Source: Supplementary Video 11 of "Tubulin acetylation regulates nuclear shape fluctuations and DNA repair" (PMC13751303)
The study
The authors damage DNA in cultured human RPE-1 (retinal epithelial) cells and ask what tubulin acetylation and the cytoskeleton around the nucleus have to do with the behaviour and repair of DNA double-strand breaks.

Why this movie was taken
It compares cells lacking αTAT1 (the enzyme that acetylates α-tubulin), plectin (a protein that cross-links the cytoskeleton), or both. All cells had cisplatin (2 µM, 24 h) before imaging. Grey shows 53BP1–RFP; its bright foci mark double-strand breaks. Five panels, one nucleus each: (i) control siRNA; (ii) siαTAT1; (iii) siPlec (plectin); (iv) siPlec + siαTAT1; (v) siPlec + nocodazole, which depolymerises microtubules. The sixth panel is empty. Live spinning-disk imaging of z-stacks, one time point every 30 s for 10 min (21 frames). No clock is printed; the scale bar is in panel v, its length not labelled or stated for the movie.

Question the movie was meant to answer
How much do the 53BP1 foci move over 10 min in each condition, and does the movement differ between conditions?

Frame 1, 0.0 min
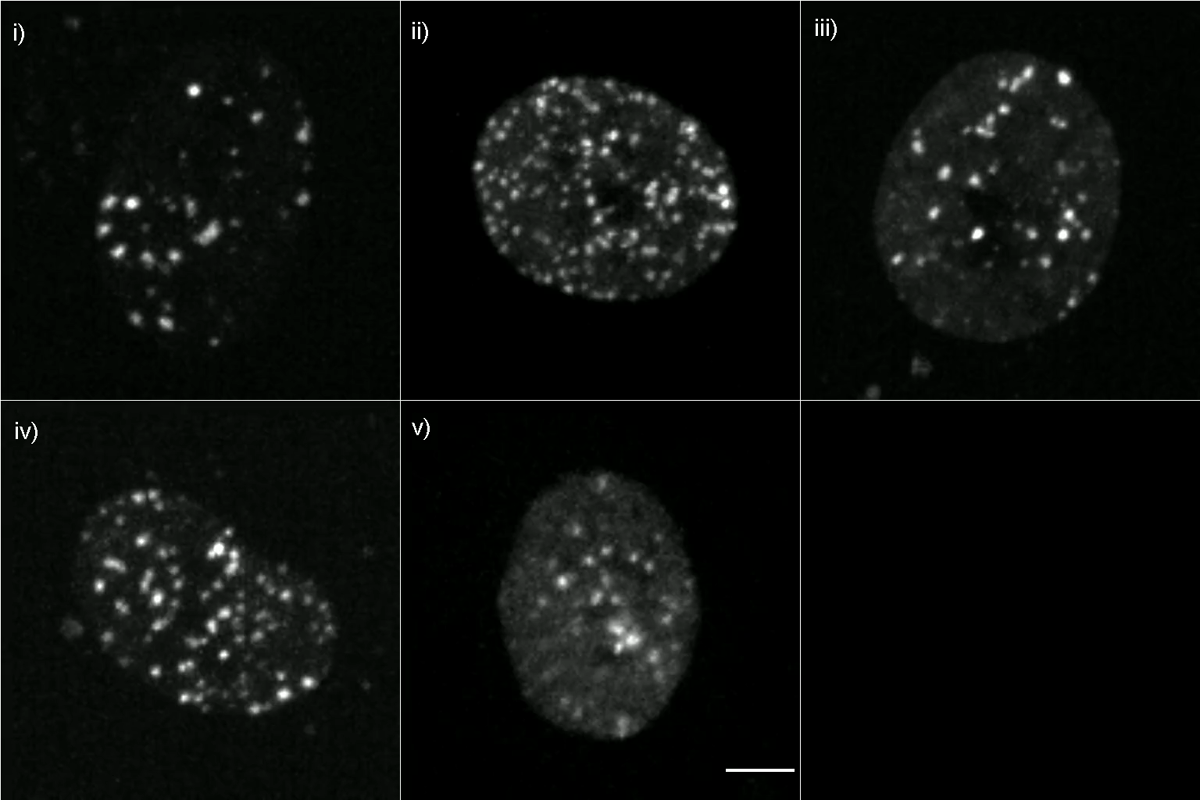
Each nucleus here is repairing cisplatin damage: the drug crosslinks DNA, and replication forks that meet the crosslinks can collapse into double-strand breaks. 53BP1 recognises histone marks on chromatin flanking a break and accumulates there, so each 53BP1–RFP focus reports a patch of damaged chromatin, while unbound protein fills the nucleoplasm. Foci move because chromatin fluctuates locally, and also because the whole nucleus can drift, turn or deform. In other work, microtubule forces passed through the LINC complexes of the nuclear envelope increase break mobility. Plectin links intermediate filaments to actin, microtubules and the envelope protein nesprin-3, so it may restrain or distribute those forces; αTAT1 acetylates α-tubulin inside the microtubule lumen. The experiment asks whether losing either, both, or plectin plus microtubules changes focus movement.

At the start, all five nuclei already hold foci, as expected after 24 h of drug. The siαTAT1 and doubly depleted nuclei carry many, the control and siPlec nuclei fewer, and the nocodazole-treated nucleus has weaker foci over a strong diffuse pool. With one cell each, this could reflect cell-cycle stage or reporter level. The doubly depleted nucleus is indented on one side, with bright foci beside the notch, possibly where the cytoskeleton presses; the others are smoothly oval. Mobility cannot yet be judged.

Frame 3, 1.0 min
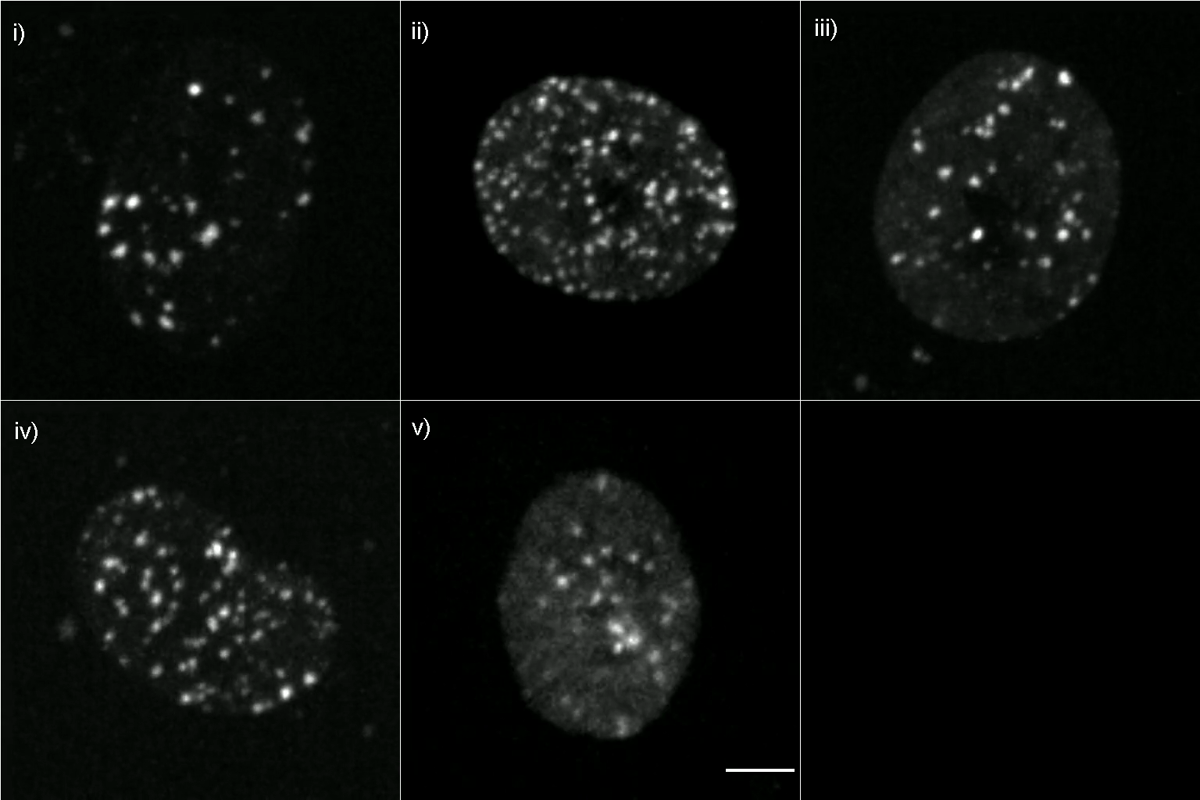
Over this first minute the damaged chromatin stays largely in place. Most bright 53BP1 foci can be matched one to one in all five nuclei and keep their neighbours, so the breaks are jiggling within small territories, as expected for chromatin tethered along its polymer and to the lamina.

The clearest change is in the control nucleus: a faint focus beside a brighter one near the nuclear edge more than doubles in brightness without moving, while that neighbour stays level. More 53BP1 is probably loading onto chromatin that was already marked, although the focus could also be moving into better view in depth.

The doubly depleted nucleus moves most. The bright foci beside its notch shift slightly and separate more clearly from one another, while foci along the far end of the opposite lobe move a little outward and those at the other end barely shift. Such uneven movement points to slight deformation of the nucleus, perhaps from forces at the indentation, rather than simple drift. Focus rotation or depth changes could contribute.

Other control foci shift slightly, largely together, and those in the siαTAT1, siPlec and nocodazole-treated nuclei hardly move. These displacements are near the limit of detection, so one minute cannot rank the conditions.

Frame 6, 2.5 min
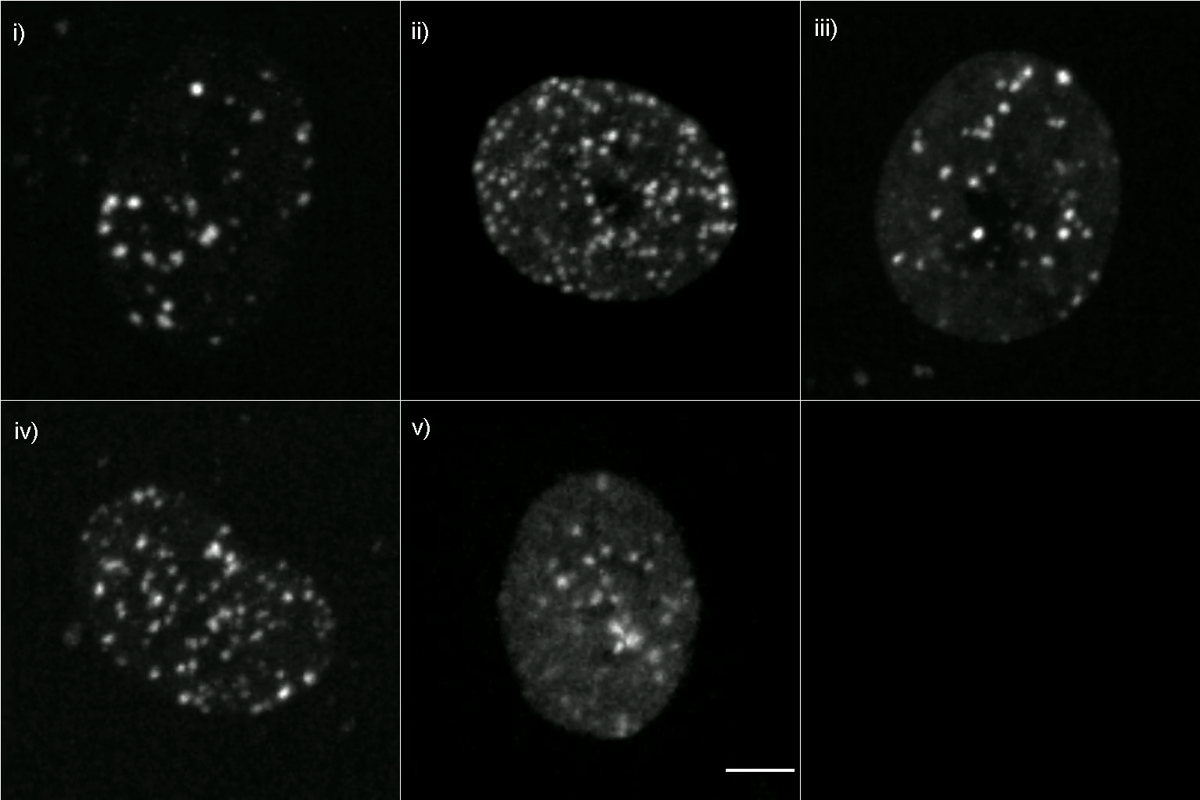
Over the next minute and a half the breaks stay confined. The 53BP1 foci in every nucleus largely keep their neighbours, so the chromatin carrying them is fluctuating locally rather than travelling across the nucleus. The nocodazole-treated nucleus holds nearly the same pattern.

The control's foci also hold their places, but the one that was brightening beside its neighbour gains a little more and levels off, and a faint isolated focus starts to show near the same end of the nucleus. A rise that reaches a plateau is what 53BP1 loading onto damaged chromatin would look like, though drift through depth is not excluded.

In the siαTAT1 nucleus, neighbouring foci beside the dark central region, probably a nucleolus, change spacing and brightness while the rim stays put. That suggests local chromatin motion, though foci shifting in depth or overlapping could look the same.

The doubly depleted nucleus keeps its notch, and the foci beside it again shift only slightly. Those at the end of the opposite lobe now sit slightly inward, so the outward movement noted earlier is better read as a small back-and-forth wobble than progressive deformation.

Outside the siPlec nucleus, small cytoplasmic spots, possibly vesicles, move farther than its foci do, showing how tightly chromatin is held. No ranking of the conditions is justified yet.

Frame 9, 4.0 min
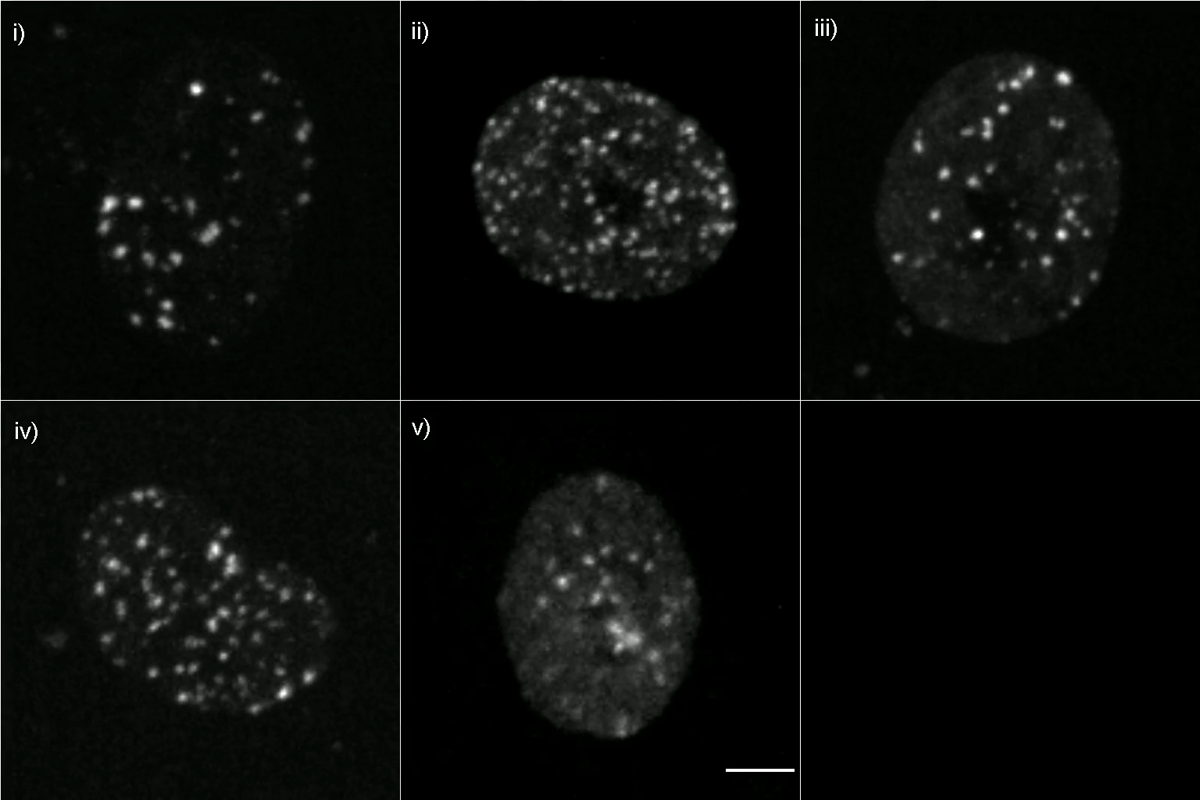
Breaks in all five nuclei remain caged. After four minutes the 53BP1 foci still keep their broad arrangement, so the damaged chromatin is sampling small territories rather than moving steadily in one direction.

In the doubly depleted nucleus, an elongated group of foci near the envelope, in the lobe away from the notch's bright foci, gathers into a more compact spot, and some interior neighbours change spacing. The notch and its foci barely move, which argues against whole-nucleus drift. Overlap in depth could also explain the merging, so this need not be true focus fusion.

The siPlec nucleus shows an equally clear exchange of neighbours: between 2.5 and 3.5 min one focus leaves a tight trio and joins a fainter focus beside it, leaving the other two as a pair. Domains about a focus width apart can therefore change partners within a minute.

In the control, a focus near one end resolves into two close foci and the faint isolated focus brightens a little more. The siαTAT1 foci beside the probable nucleolus shift only slightly, and the nocodazole-treated nucleus stays close to its earlier pattern.

Beside the siPlec nucleus, a cytoplasmic spot moves away from the envelope and then appears close to it within 30 s. This looks like intermittent transport, possibly along microtubules, yet the nearest foci show no matching displacement.

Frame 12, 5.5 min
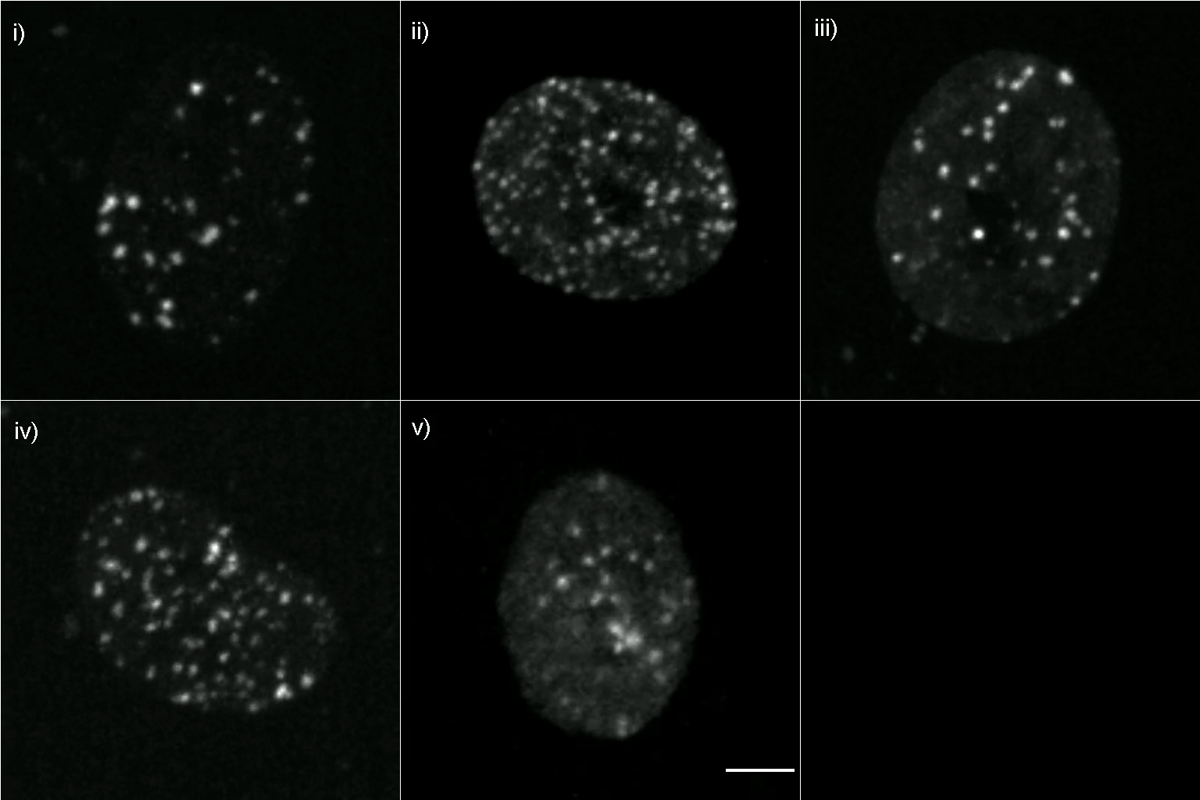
Damage foci in the doubly depleted nucleus keep rearranging locally. A compact 53BP1 spot on the envelope opposite the notch stretches within 30 s into a short row along the nuclear edge and stays that way, and a single bright focus at the end of the same lobe begins to elongate and bulge on one side. The group that compacted in the other lobe loosens again. The notch patches keep their several-part shape and most neighbours hold their positions, so small chromatin domains are shifting relative to one another rather than the whole nucleus drifting. Clusters that loosen this quickly are probably groups of separate breaks, so the earlier compaction need not mean lasting fusion, though changes in depth remain possible.

In the control nucleus, a faint focus emerges beside a bright one near one end, and the isolated focus near the opposite end about doubles in brightness, while established foci nearby slowly fade. Both rise gradually over minutes almost in place, which fits 53BP1 accumulating, but slow movement into view could look alike, so I would not call them new breaks.

The siPlec foci barely shift while spots outside travel farther. The siαTAT1 and nocodazole-treated nuclei nearly keep their patterns; the contrast with double depletion is suggestive, but this is one cell each and needs tracking.

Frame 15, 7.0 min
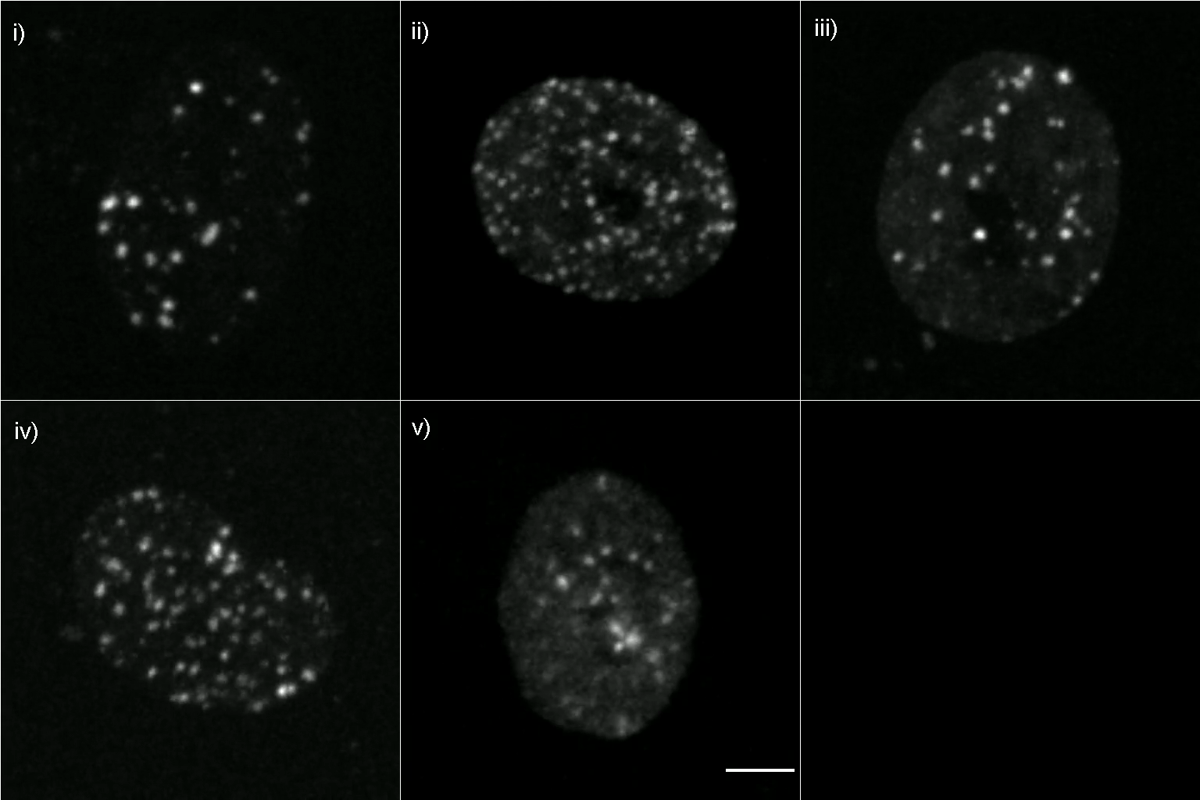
The damaged chromatin stays caged, but one lobe of the doubly depleted nucleus is clearly active. The bright focus at its end that had begun to elongate resolves into two touching foci by 7.0 min, probably neighbouring breaks separating or turning side-on. Over the same interval the foci around that lobe's far edge swing by up to about a focus width, slightly inward overall, while the notch and its bright foci hold. Movement confined to one lobe means that part of the nucleus is flexing; it is not steady travel or rotation of the whole nucleus.

In the siPlec nucleus, a few neighbouring foci near the envelope, on the side away from the probable nucleolus, shift by about a focus width or less. Two cytoplasmic spots outside move farther, possibly transported on microtubules, without dragging the nearby foci along.

The siαTAT1 nucleus keeps its dense pattern, and the clustered breaks in the nocodazole-treated nucleus hardly change. That stillness fits loss of microtubule-driven agitation, but one cell is weak evidence.

Most control foci fade slightly as nucleoplasmic signal drops in all the nuclei; this is probably bleaching, so it should not be read as completed repair. Against that decline, the two late-emerging control foci go on brightening, so 53BP1 is probably still being added there.

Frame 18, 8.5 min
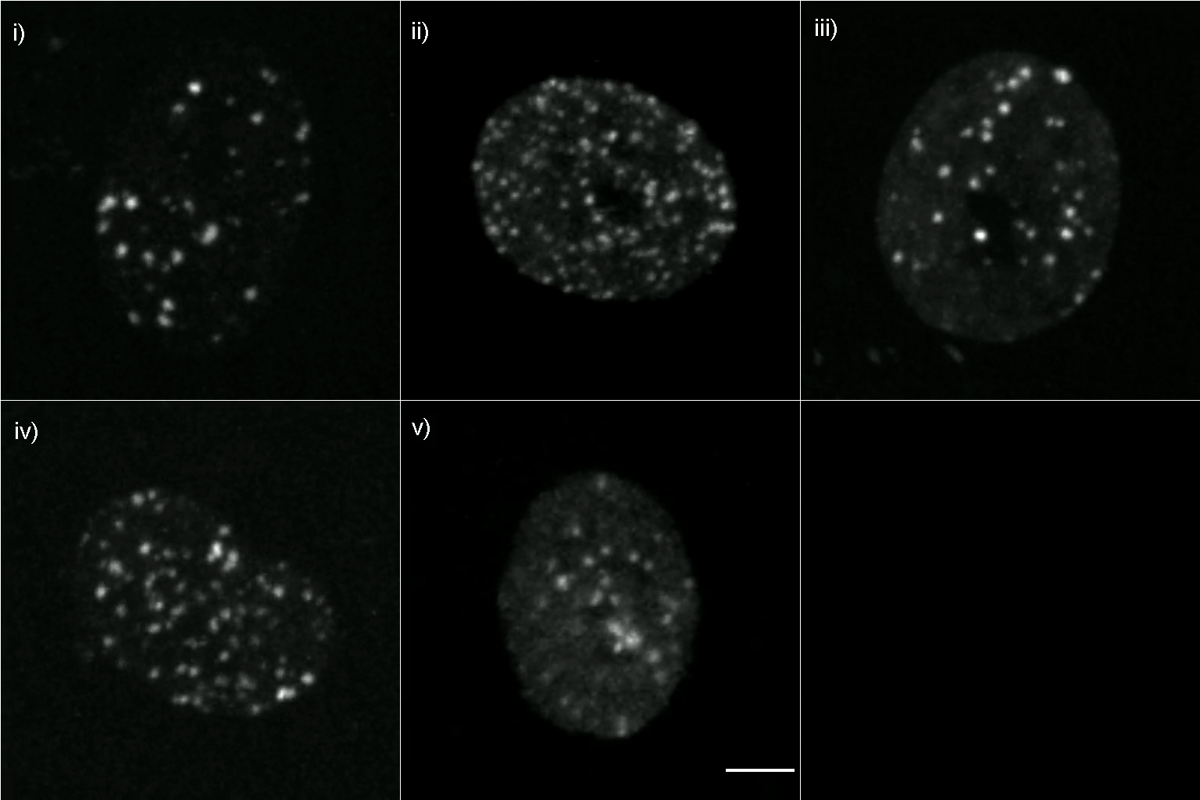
The breaks remain caged, with the clearest local rearrangement again in the doubly depleted nucleus. Inside the lobe away from its bright end pair, a loose cluster of 53BP1 foci stretches into a short chain and then opens into a small arc. At the far end of the other lobe, the bright pair at the envelope draws closer and partly overlaps before starting to part again. The foci around that end swing back outward by over half a focus width, reversing their earlier inward shift, while the notch and its foci hold. The lobe is therefore wobbling, with neighbouring chromatin domains probably jostled independently on top of that, although the arc could also come from foci shifting in depth.

In the siPlec nucleus, a few foci on the side away from the probable nucleolus change spacing by about a focus width, and the foci as a whole begin to turn very slightly together. Spots in the cytoplasm shift more and another comes into view, without nearby foci following.

The control, siαTAT1 and nocodazole-treated nuclei nearly keep their patterns. Double depletion therefore still looks most mobile. Having many foci to watch is not the whole reason, because the siαTAT1 nucleus holds even more and is much quieter.

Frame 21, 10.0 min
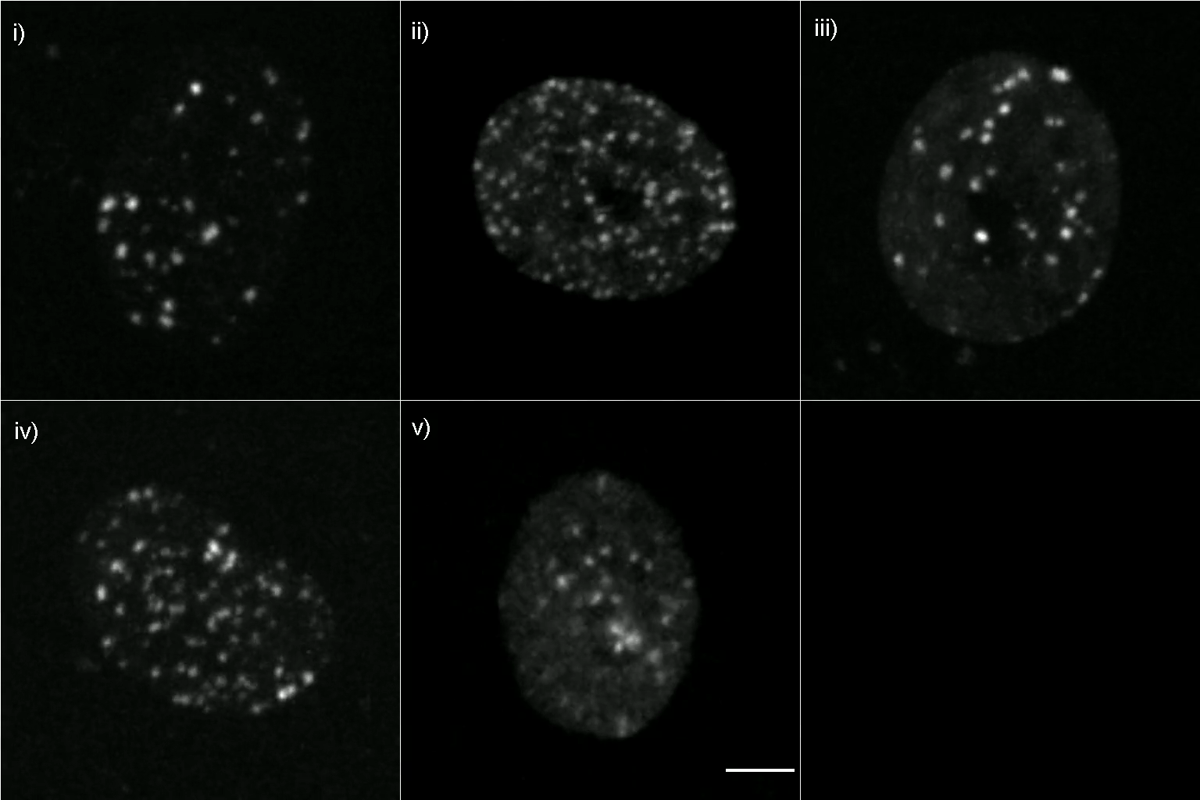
The breaks end the movie still caged: over ten minutes no 53BP1 focus that can be followed crosses its nucleus, and the damaged chromatin mostly fluctuates in place. In the doubly depleted nucleus, the small arc persists, the end pair stays resolved, and central foci line up into a short curved row. Foci at the tip of the lobe away from the end pair now move outward by most of a focus width, while the end-pair lobe hardly shifts. This fits local jostling plus slight deformation, so not all of its movement need be chromatin diffusion.

The siPlec nucleus moves most in this last stretch. Its foci turn together by about 1°, so those near the rim shift more than those inside, as expected when the whole nucleus rotates a little. A bright focus at the envelope broadens into two lobes, probably neighbouring breaks separating slightly or turning into view, while cytoplasmic spots move farther. The control, siαTAT1 and nocodazole-treated nuclei barely change.

If plectin restrains forces carried by acetylated microtubules, siαTAT1 should calm siPlec nuclei. This doubly depleted cell is not calmer than the siPlec one, even when whole-nucleus drift and rotation are removed, but one indented nucleus cannot decide it; many cells must be compared.

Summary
Cisplatin crosslinks can become double-strand breaks during replication, and 53BP1 gathers on the chromatin around them. Chromatin tethering confines these breaks, while thermal and enzymatic motion and cytoskeletal forces on the envelope can move them. Throughout the ten minutes, most foci kept their neighbours and none that could be followed crossed its nucleus. The doubly depleted nucleus rearranged most: one group near the envelope compacted by 4.0 min and loosened again, a different envelope spot stretched into a row at 4.5 min, a bright end focus resolved into two by 7.0 min, and interior arcs and rows formed by 8.5–10.0 min. Its lobes wobbled while the notch shape held. In siPlec, one focus changed partners at 2.5–3.5 min and the nucleus turned by about 2° in the last minutes. The siαTAT1 and nocodazole-treated nuclei nearly kept their patterns. The control's old foci were also steady, but three faint or unseen foci brightened and lasted. Falling signal elsewhere is probably bleaching, not repair.

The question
Partly. The scale bar's length is not stated, so distances are given relative to it. After removing whole-nucleus drift and rotation, a typical focus moved over 4 min, beyond its 30 s jitter, by about 3% of the bar in siPlec + siαTAT1, 2.5% in siPlec, 1.7% in control, 1.2% in siαTAT1 and 0.6% in siPlec + nocodazole. The first two overlap, and so nearly do control and siαTAT1; the nocodazole-treated nucleus is clearly stillest. This fits plectin restraining microtubule-driven movement that does not require αTAT1, and in other work nocodazole also reduces break mobility (PMC12174318). But cells vary: a control nucleus in a companion movie moves about as much as the siPlec nucleus here, if the scale bars match. In the companion vimentin movie the double depletion with αTAT1 is again the most mobile. One nucleus per condition cannot establish the effect; focus density, nuclear shape and depth are uncontrolled, and nocodazole without siPlec is missing here. Many tracked cells are needed.

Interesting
First, three control foci strengthen almost in place: one beside a brighter focus nearly triples by 2 min and levels off, an isolated one emerges from about 1 min and levels off near 6.5 min, and one beside the brightest focus near the opposite end emerges from about 4 min and nears its plateau by 7.5 min. Their rise against general fading suggests 53BP1 being recruited; foci entering view remain possible. Full z-stacks with a second break marker, such as MDC1, would help decide.

Second, several control foci form a partial ring around a dim region throughout. This may be damaged chromatin surrounding a nucleolus. The arrangement is clear, the identity only a guess; a nucleolar marker such as fibrillarin would test it.

Third, bright foci persist beside the doubly depleted nucleus's notch, which barely changes. A stable cytoskeletal structure could indent the envelope and favour local damage or bring breaks there; in breast cancer cells vimentin accumulates in such concavities (PMC11647624). Chance is possible and confidence is low. Imaging microtubules, vimentin and lamin alongside 53BP1 in many notched nuclei, then releasing the indentation, would test this.

